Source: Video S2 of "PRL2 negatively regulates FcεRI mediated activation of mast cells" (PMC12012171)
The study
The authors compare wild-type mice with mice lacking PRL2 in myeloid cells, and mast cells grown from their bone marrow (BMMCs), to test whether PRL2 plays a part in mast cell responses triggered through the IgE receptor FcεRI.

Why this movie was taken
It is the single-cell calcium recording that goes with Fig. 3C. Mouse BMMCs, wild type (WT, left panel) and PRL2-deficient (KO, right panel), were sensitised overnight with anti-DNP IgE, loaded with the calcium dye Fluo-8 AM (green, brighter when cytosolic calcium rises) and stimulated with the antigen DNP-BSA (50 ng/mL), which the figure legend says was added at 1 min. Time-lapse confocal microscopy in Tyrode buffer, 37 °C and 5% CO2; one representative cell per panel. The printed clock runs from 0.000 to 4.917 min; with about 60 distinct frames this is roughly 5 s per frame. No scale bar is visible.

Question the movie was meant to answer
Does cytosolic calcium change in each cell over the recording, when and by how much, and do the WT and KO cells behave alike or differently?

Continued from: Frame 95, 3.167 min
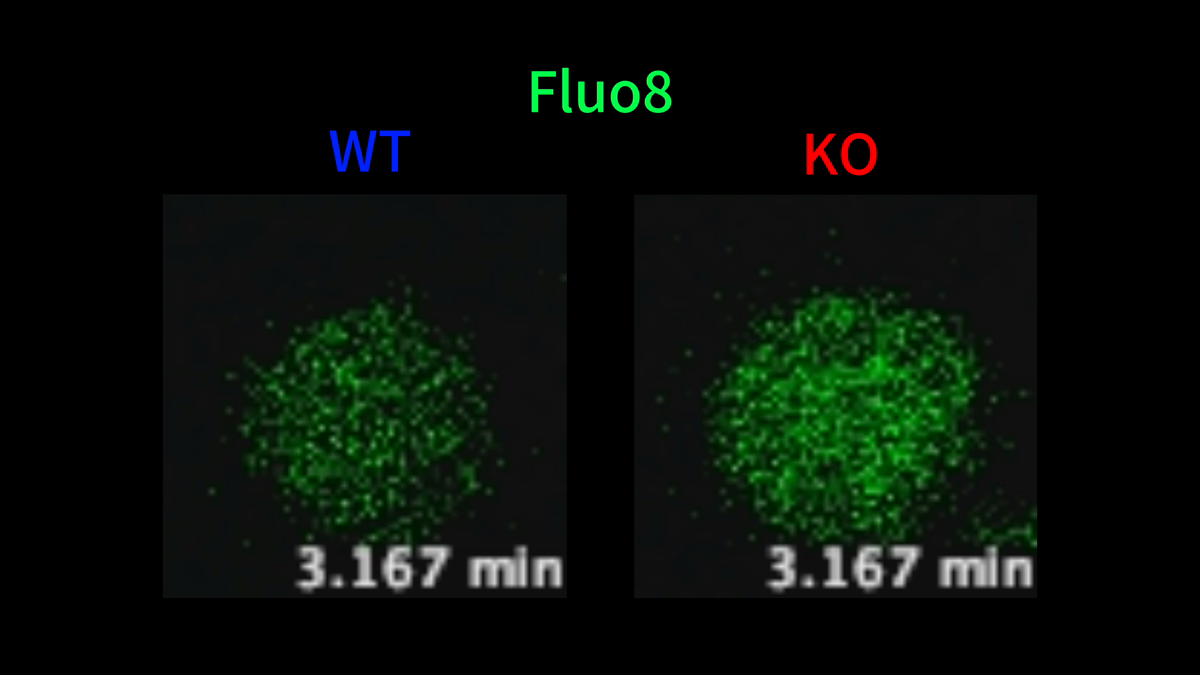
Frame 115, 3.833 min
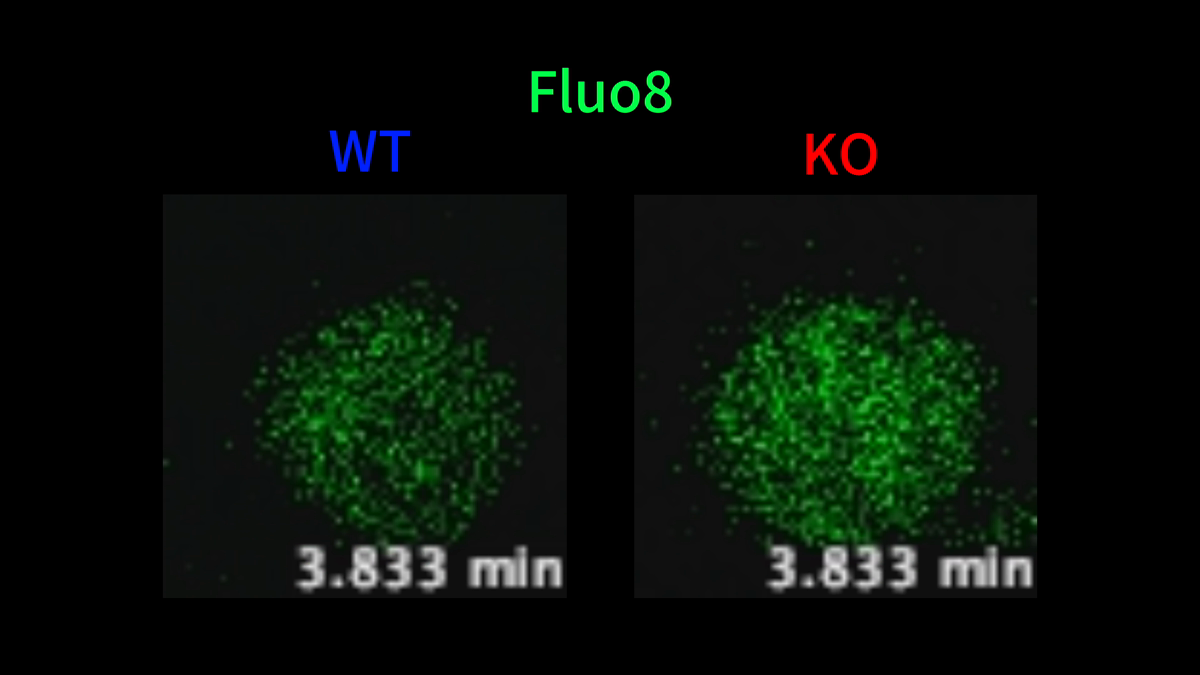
The KO mast cell's second calcium rise has levelled off into a sustained plateau, and the WT cell goes through a smaller second rise of its own. KO Fluo-8 stays at about 2.1 times rest across the cell from 3.167 to 3.833 min, with only small fluctuations and no clear spike or wave. Supply and pumping are therefore again near balance, nearly three minutes after antigen was due. Holding that balance for about 40 s fits steady Orai entry better than repeated ER release, which would more often give separate spikes, although closely spaced releases could blur together at this sampling. The KO cell's brighter patches keep changing place, so they look more like noise or shifting focus than fixed release sites.

The WT signal builds gradually to about twice its resting level at 3.583 min and eases back to about 1.8 times by 3.833 min. WT supply therefore strengthens again for tens of seconds, so a second phase is not peculiar to the KO cell; it is weaker and less lasting in the WT cell. The brighter WT flank is the one that has stood out since before the main response and need not mark a local source. The difference in sustained calcium persists, still in one cell per genotype.

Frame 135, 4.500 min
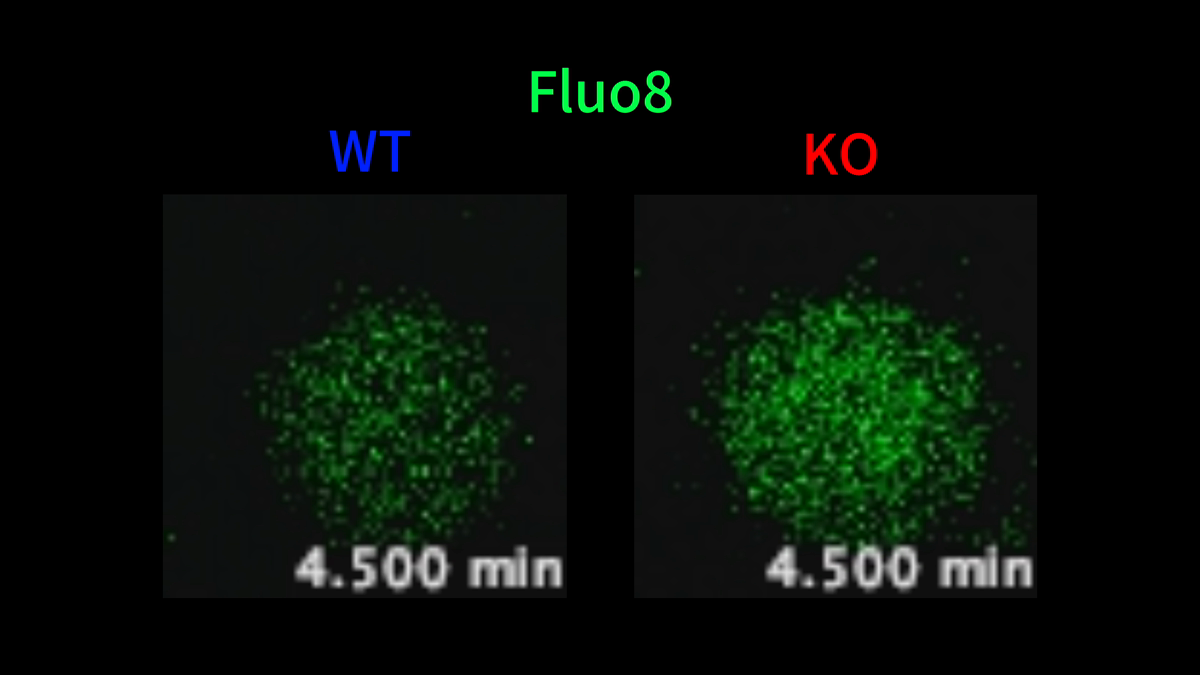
The KO mast cell sustains its calcium plateau for another 40 s, while the WT cell's second rise holds and then gives way. KO Fluo-8 remains high across the cell through 4.500 min, about three and a half minutes after antigen was due, at 2.1 to 2.3 times rest with no separate spikes and no steady decline. With roughly 80 s of near balance since the second rise, continuous entry, probably through Orai, looks still more likely than repeated store release, though only removing external calcium would test this.

The WT cell stays near 1.8 times its resting level to 4.417 min, apart from a one-frame dip at 4.083 min, then drops by about a tenth at 4.500 min to about 1.6 times. Its pumps are again getting ahead of supply, but calcium has not returned to rest; bleaching or focus could contribute to the drop. In other mast cell work, calcium entry supports degranulation (PMC4133723); Fluo-8 does not show whether either cell's granules are being released.

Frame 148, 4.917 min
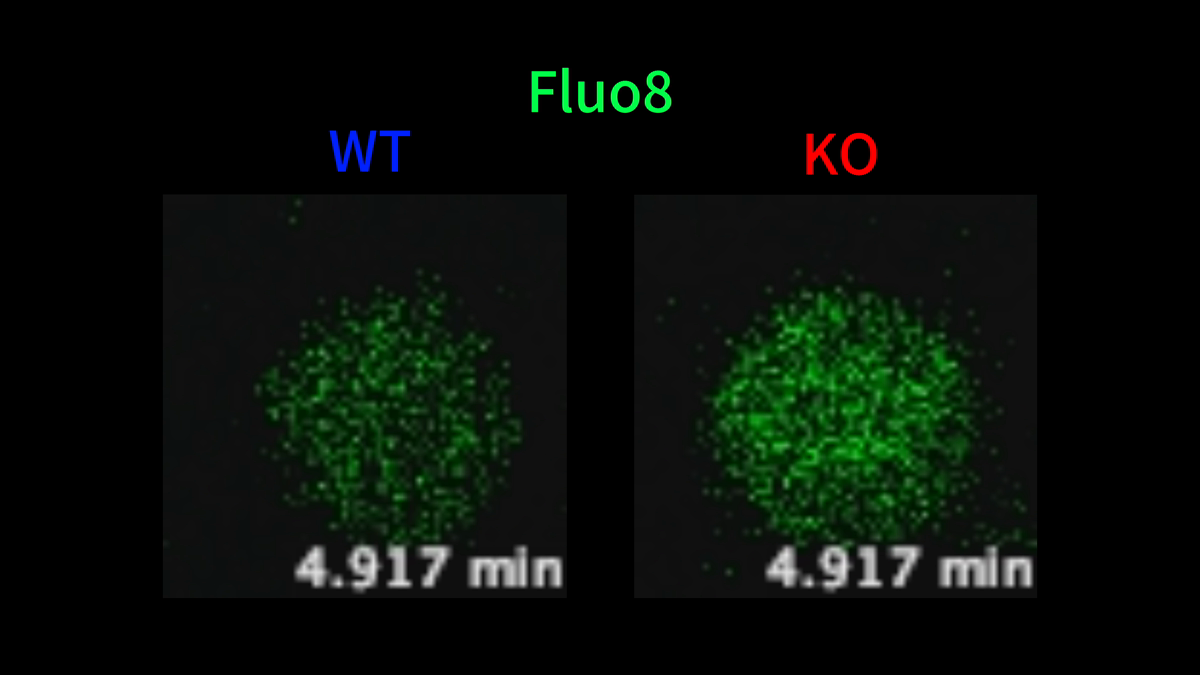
The KO mast cell still holds its calcium plateau when the recording ends, nearly four minutes after antigen was due, while the WT cell stays at its reduced level. KO Fluo-8 fluctuates around 2.1 times rest, ending at about 2.0 times. Supply and pumping have now stayed near balance for about 105 s, with at most a slight easing in the last frames. WT Fluo-8 is flat at about 1.5 times its resting level, with no late rise but no full recovery either.

Both cells thus began to respond together near 1.58 min and peaked at a similar multiple of their own baselines, about 2.4 to 2.5 times. The WT cell peaked at once, lost about two-thirds of its rise by the end and showed only a weak second phase, while the KO cell dipped, rose again and kept nearly four-fifths of its peak rise. This fits PRL2 restraining how long calcium is supplied rather than when the response starts or how high it first goes, perhaps by limiting signalling upstream of PLCγ or calcium entry itself. Fluo-8 cannot separate these or rule out slower clearance, and one cell per genotype with unequal baselines cannot establish the effect.

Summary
Mast cells carry IgE on FcεRI. When antigen crosslinks it, PLCγ signalling is known to release ER calcium through IP3, and store depletion then opens Orai channels (PMC4133723), while pumps work to restore rest. Fluo-8 shows only the resulting cytosolic calcium.

Before antigen both cells stayed near their own baselines, the KO cell about 1.4 times as bright. Around 1.000 min the WT cell lifted briefly to about 1.5 times rest, possibly a disturbance from adding antigen, and was back near rest by 1.167 min. The main rise came between 1.500 and 1.583 min in both. The WT cell reached its peak, about 2.5 times rest, in that single step; the KO cell took until 1.750 to 1.833 min to reach about 2.4 times. The WT signal then declined to about 1.5 times by 2.917 min, rose weakly to about twice rest near 3.583 min, and ended at about 1.5 times. The KO cell held its level to 2.083 min, stepped down to about 1.9 times, climbed again from about 2.6 min, and from 3.167 to 4.917 min stayed at 2.0 to 2.3 times, where supply, probably including Orai entry, roughly balanced pumping.

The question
Calcium changes in both cells. Onset is shared (1.583 min) and the peak is similar relative to each cell's own start; what differs is how much is kept. By the end the WT cell has lost about two-thirds of its rise, while the KO cell keeps nearly four-fifths. The frames at 0.000, 1.583, 1.833, 2.917, 3.583 and 4.917 min show this. The KO cell looks much brighter throughout largely because it started brighter; its absolute gain at peak was about 30% larger.

The movie answers the question clearly for timing and duration in these two cells, less surely for amount. The signal is noisy, Fluo-8 is uncalibrated, and the multiples depend on the display's black level and on a small focus or position shift soon after addition. One cell per genotype cannot establish that PRL2 loss causes the difference. In the paper's companion recording (Video S4), the vehicle-treated KO cell both peaked higher, at over 3 times rest against 2 for WT, and stayed higher, so the similar peaks here may not be general.

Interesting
1. Both cells show two phases, an abrupt jump and a slower second rise, but the second is strong and lasting in the KO cell and weak and later in the WT cell. This could be store release followed by Orai entry that PRL2 normally limits. I am confident of the two KO phases, moderately of the WT one, and unsure of the cause. Removing external calcium or blocking Orai, then adding calcium back after thapsigargin, would test it.

2. The two cells share a lag of about 30 to 35 s and a similar relative peak yet differ in duration, so PRL2 might act on maintaining or ending the signal. PI3K is one candidate: in Video S4, wortmannin-treated cells of both genotypes rose only to about 1.4 to 1.5 times rest. In leukaemia models, however, PRL2 loss raises PTEN and lowers AKT signalling (PMC10619439), which would predict the opposite, so a different substrate or cell-specific wiring may apply. Many single-cell traces across antigen doses, alongside Syk, LAT, PLCγ and AKT phosphorylation time courses, would help decide.

3. The KO cell is brighter before antigen (0.000 min). Resting calcium could be higher without PRL2, but unequal loading or focus is equally plausible. Ratiometric Fura-2, calibrated in many cells with and without IgE, would decide.

